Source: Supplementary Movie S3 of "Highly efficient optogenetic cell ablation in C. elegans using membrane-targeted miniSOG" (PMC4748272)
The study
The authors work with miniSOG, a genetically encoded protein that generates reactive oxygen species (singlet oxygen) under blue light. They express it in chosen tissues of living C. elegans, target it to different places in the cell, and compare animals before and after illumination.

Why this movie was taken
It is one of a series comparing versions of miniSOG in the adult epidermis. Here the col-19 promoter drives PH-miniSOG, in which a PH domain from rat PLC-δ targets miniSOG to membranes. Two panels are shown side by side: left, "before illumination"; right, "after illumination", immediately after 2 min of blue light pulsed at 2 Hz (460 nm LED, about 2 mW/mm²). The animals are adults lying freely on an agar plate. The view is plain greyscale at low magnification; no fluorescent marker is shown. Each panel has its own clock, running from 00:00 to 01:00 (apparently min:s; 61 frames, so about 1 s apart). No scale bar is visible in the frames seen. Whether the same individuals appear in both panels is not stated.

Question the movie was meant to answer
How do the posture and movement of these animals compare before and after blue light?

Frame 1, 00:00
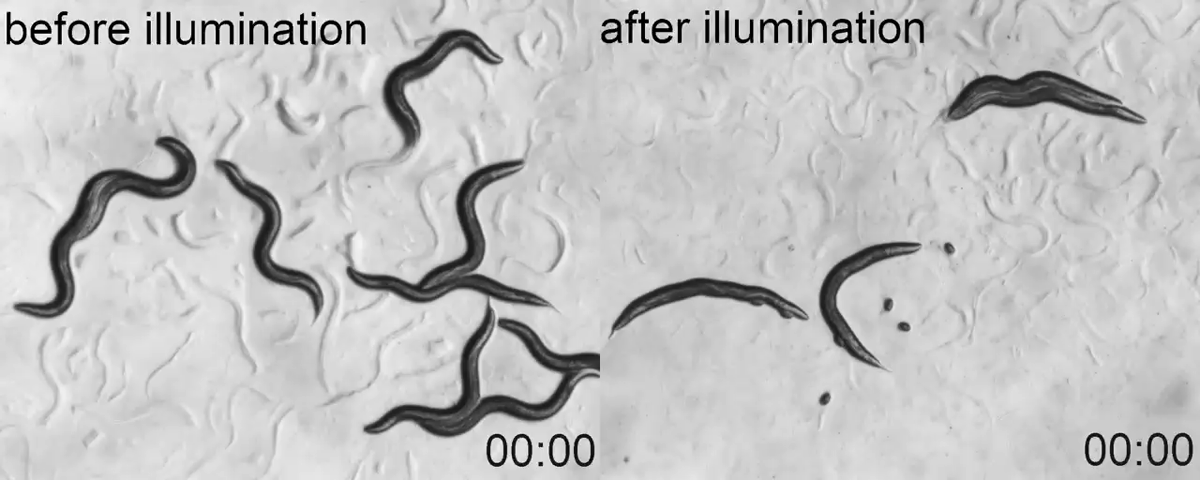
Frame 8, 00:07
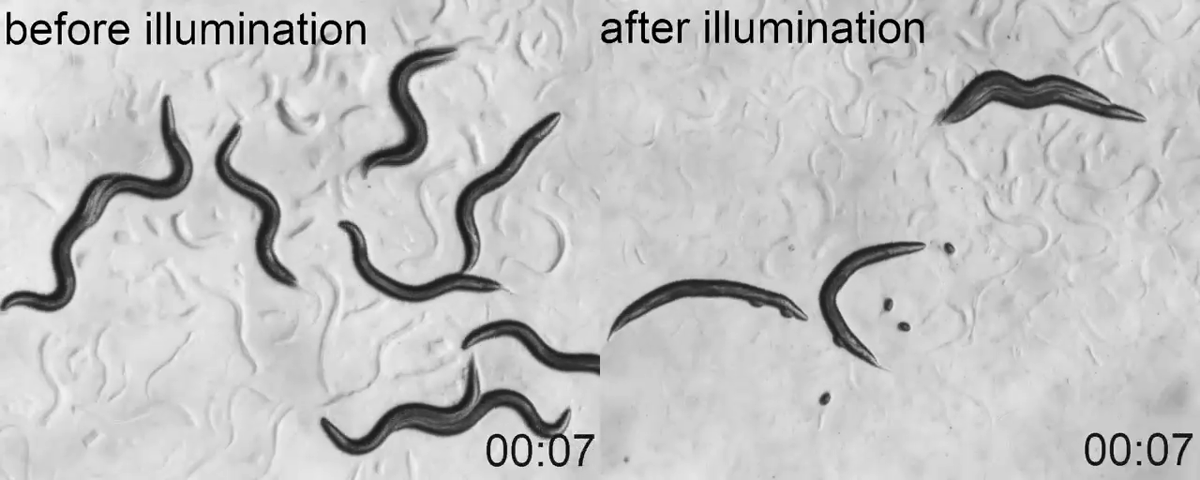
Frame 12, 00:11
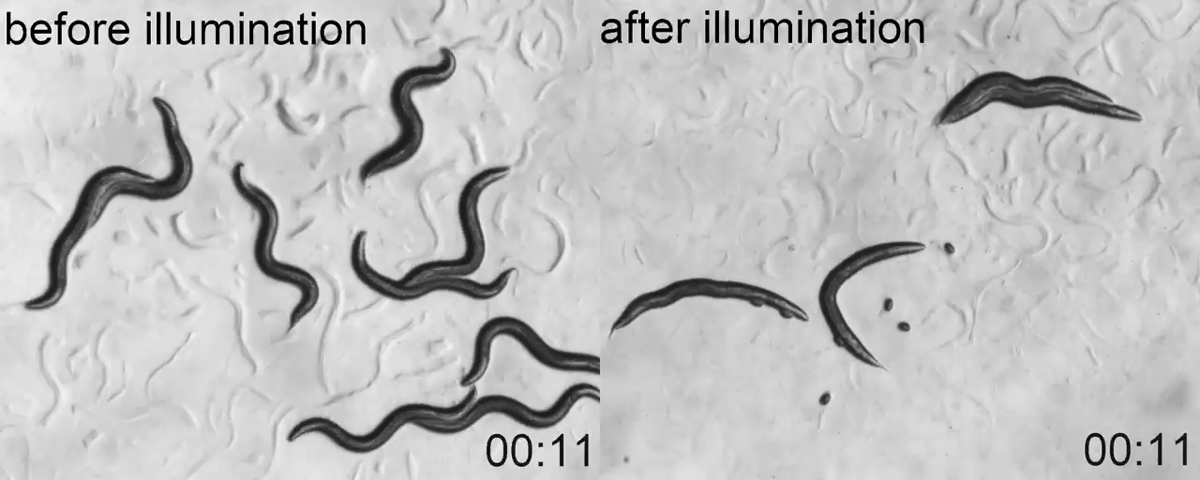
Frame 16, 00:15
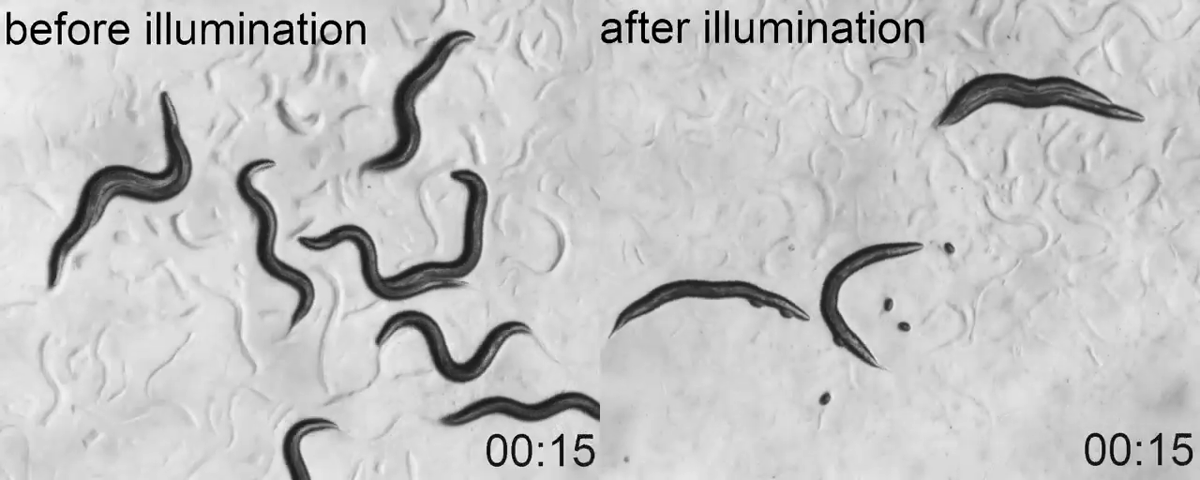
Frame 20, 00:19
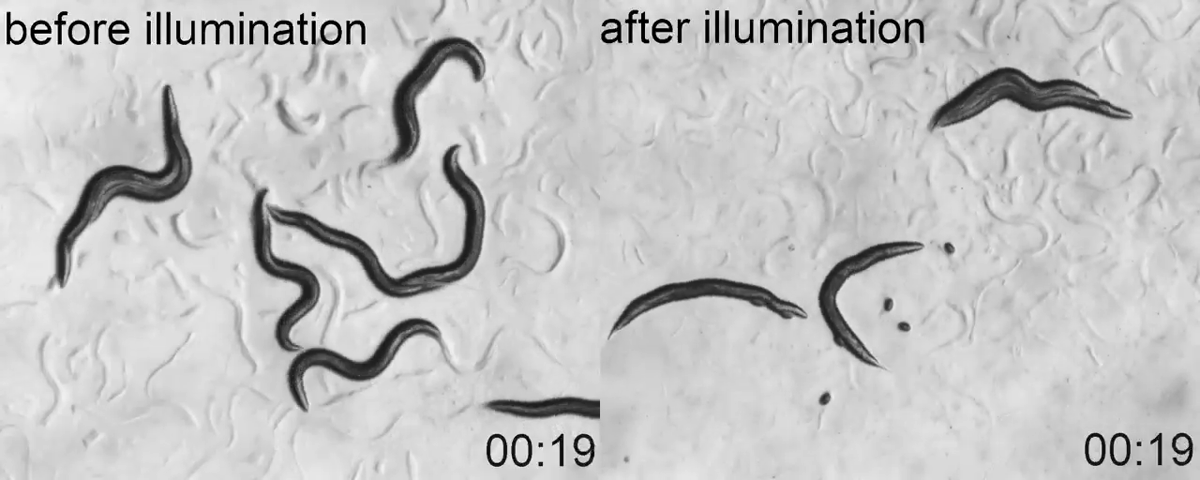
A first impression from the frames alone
Two slow body waves start near the same end and die out in about the same mid-body region. A shallow trough moves along the pair, almost stops near the middle by about 00:24 and flattens. A second forms near the original end from about 00:26, is deepest around 00:41, slows in a similar place and fades by about 00:51. Paralysis alone would not give a repeatable start and stop. Possible explanations are a surviving anterior rhythm that cannot spread, uneven epidermal damage or miniSOG level along the body, a mid-body mechanical weak point (for example where muscle support fails), or loading by the partner. The background does not predict a fixed stall point, but only two waves are seen.

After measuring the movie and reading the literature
Near-paralysed worms still make weak crawling waves
After light damage to the skin, one pair of worms still passed slow bends down their bodies and crept forward; bends to one side faded near mid-body both times, but bends to the other side passed that point both times, so there is no block there for all bends.

The far dark form in the illuminated panel is two adults lying side by side and bending as one. The observation holds: two slow troughs start at about 0.35 of the body and both fade at 0.59, on both outlines and at three thresholds. The signal is well above that of the two still worms beside it (2.31 against 0.69 and 0.54).

A general block at that place does not hold. Crests of opposite sign pass it in 2 of 2 cycles and reach about 0.75; the lower outline, which follows one worm, agrees. The first trough also pauses earlier, at 0.45, and then moves on.

One test went against my own first reading. I had said that the whole body stops at once. With front and rear zones that share no pixels, their movement correlates only weakly (0.22, p = 0.18). Neighbouring zones do advance together in two fast windows, but body-wide stopping is not shown. A stall for bends to one side only, or a bent resting posture that hides troughs, therefore stays open at about 30%. Two cycles in one pair cannot settle it.

What I keep is narrower. In 1 pair, bends travel rightward while the pair creeps leftward by 27 px, about one eighth of a body length in a minute. The best reading is weak residual crawling, about 65%. Head position is inferred from wave direction; cause and mechanism are untested. Among six other illuminated epidermal forms measured, one, an isolated Movie S2 animal with mitochondrial miniSOG, shows large waves. They come in bursts and its trough runs on to 0.82. The stall appears in 0 of 4 other movies opened, of which two were measured.

I also drop the idea that damaged worms cannot hold a bend. The pair's bends relax in about nine seconds while an idle healthy worm keeps its own, but the S2 animal holds a bend of -4.3 to -3.0 over ten frames.

The source paper already reports local twitches and ineffective contractions, counts such animals as paralysed, and shows incomplete paralysis at two minutes and slowed movement after one. It does not describe travelling waves. Relaxation of bends when muscle drive falls is known. What is left is a small addition: in one pair the leftover movement is an ordered wave. Following many isolated animals, and scoring bends to each side separately, would test the one-sided stall.

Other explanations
1. Fixed block for all bends at mid-body: about 5%. Against: 2 of 2 crests pass it (lower outline).
2. One-sided stall or posterior bias, where bends to one side fade near 0.59: about 30%, not excluded. For: 2 of 2 troughs; posterior mean curvature is positive. Against: with the mean removed, faint troughs appear at 0.70-0.71 in f31-34 after cycle 1, but not after cycle 2 and near noise; the mean is made from the same waves.
3. Partner loading as contributor: about 25%. Cannot be tested because the pair never separates. For: bodies move as one. Against: bursts in one isolated S2 animal of another strain.
4. Normal pausing as the timing: about 25%. One non-illuminated idle worm keeps a trough at 0.65-0.77 for 25 s, so standing still bends are normal.
5. Tracking, codec or drift artefact: under 3%.
Percentages overlap because 2-4 may act together with residual crawling.

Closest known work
Nearest is the source, PMC4748272 (opened): residual contractions, partial paralysis and slowing are known. Left as new: only that in 1 pair the remaining movement is an ordered travelling wave with slow forward creep.
PMC8560089 (passages opened): brief muscle inhibition straightens worms elastically, then undulation resumes. Same: bends fall when drive falls. Differs: muscle target, healthy epidermis.
PMC7986531 (passages opened): slow undulation in GABA transmission mutants; different cause; no mid-body stall in the passages read.
PMC3391229 (abstract only): normal curvature waves starting at the head.

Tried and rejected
Lab-frame kymograph with a crop that cut the left end; replaced. Wrong crops; redone. Simultaneous whole-body stopping: not supported once zones do not overlap (r = 0.22, p = 0.18). Loss of bend holding: 1 pair for, 1 S2 animal against, and the one healthy comparison worm has much deeper bends. S1 illuminated control: outline length jumps between 109 and 262 px as worms touch or leave the box, so not usable. Upper-outline crest readings at 0.79 are the step at the shorter worm's end. Searches found no mid-body stall after epidermal damage.

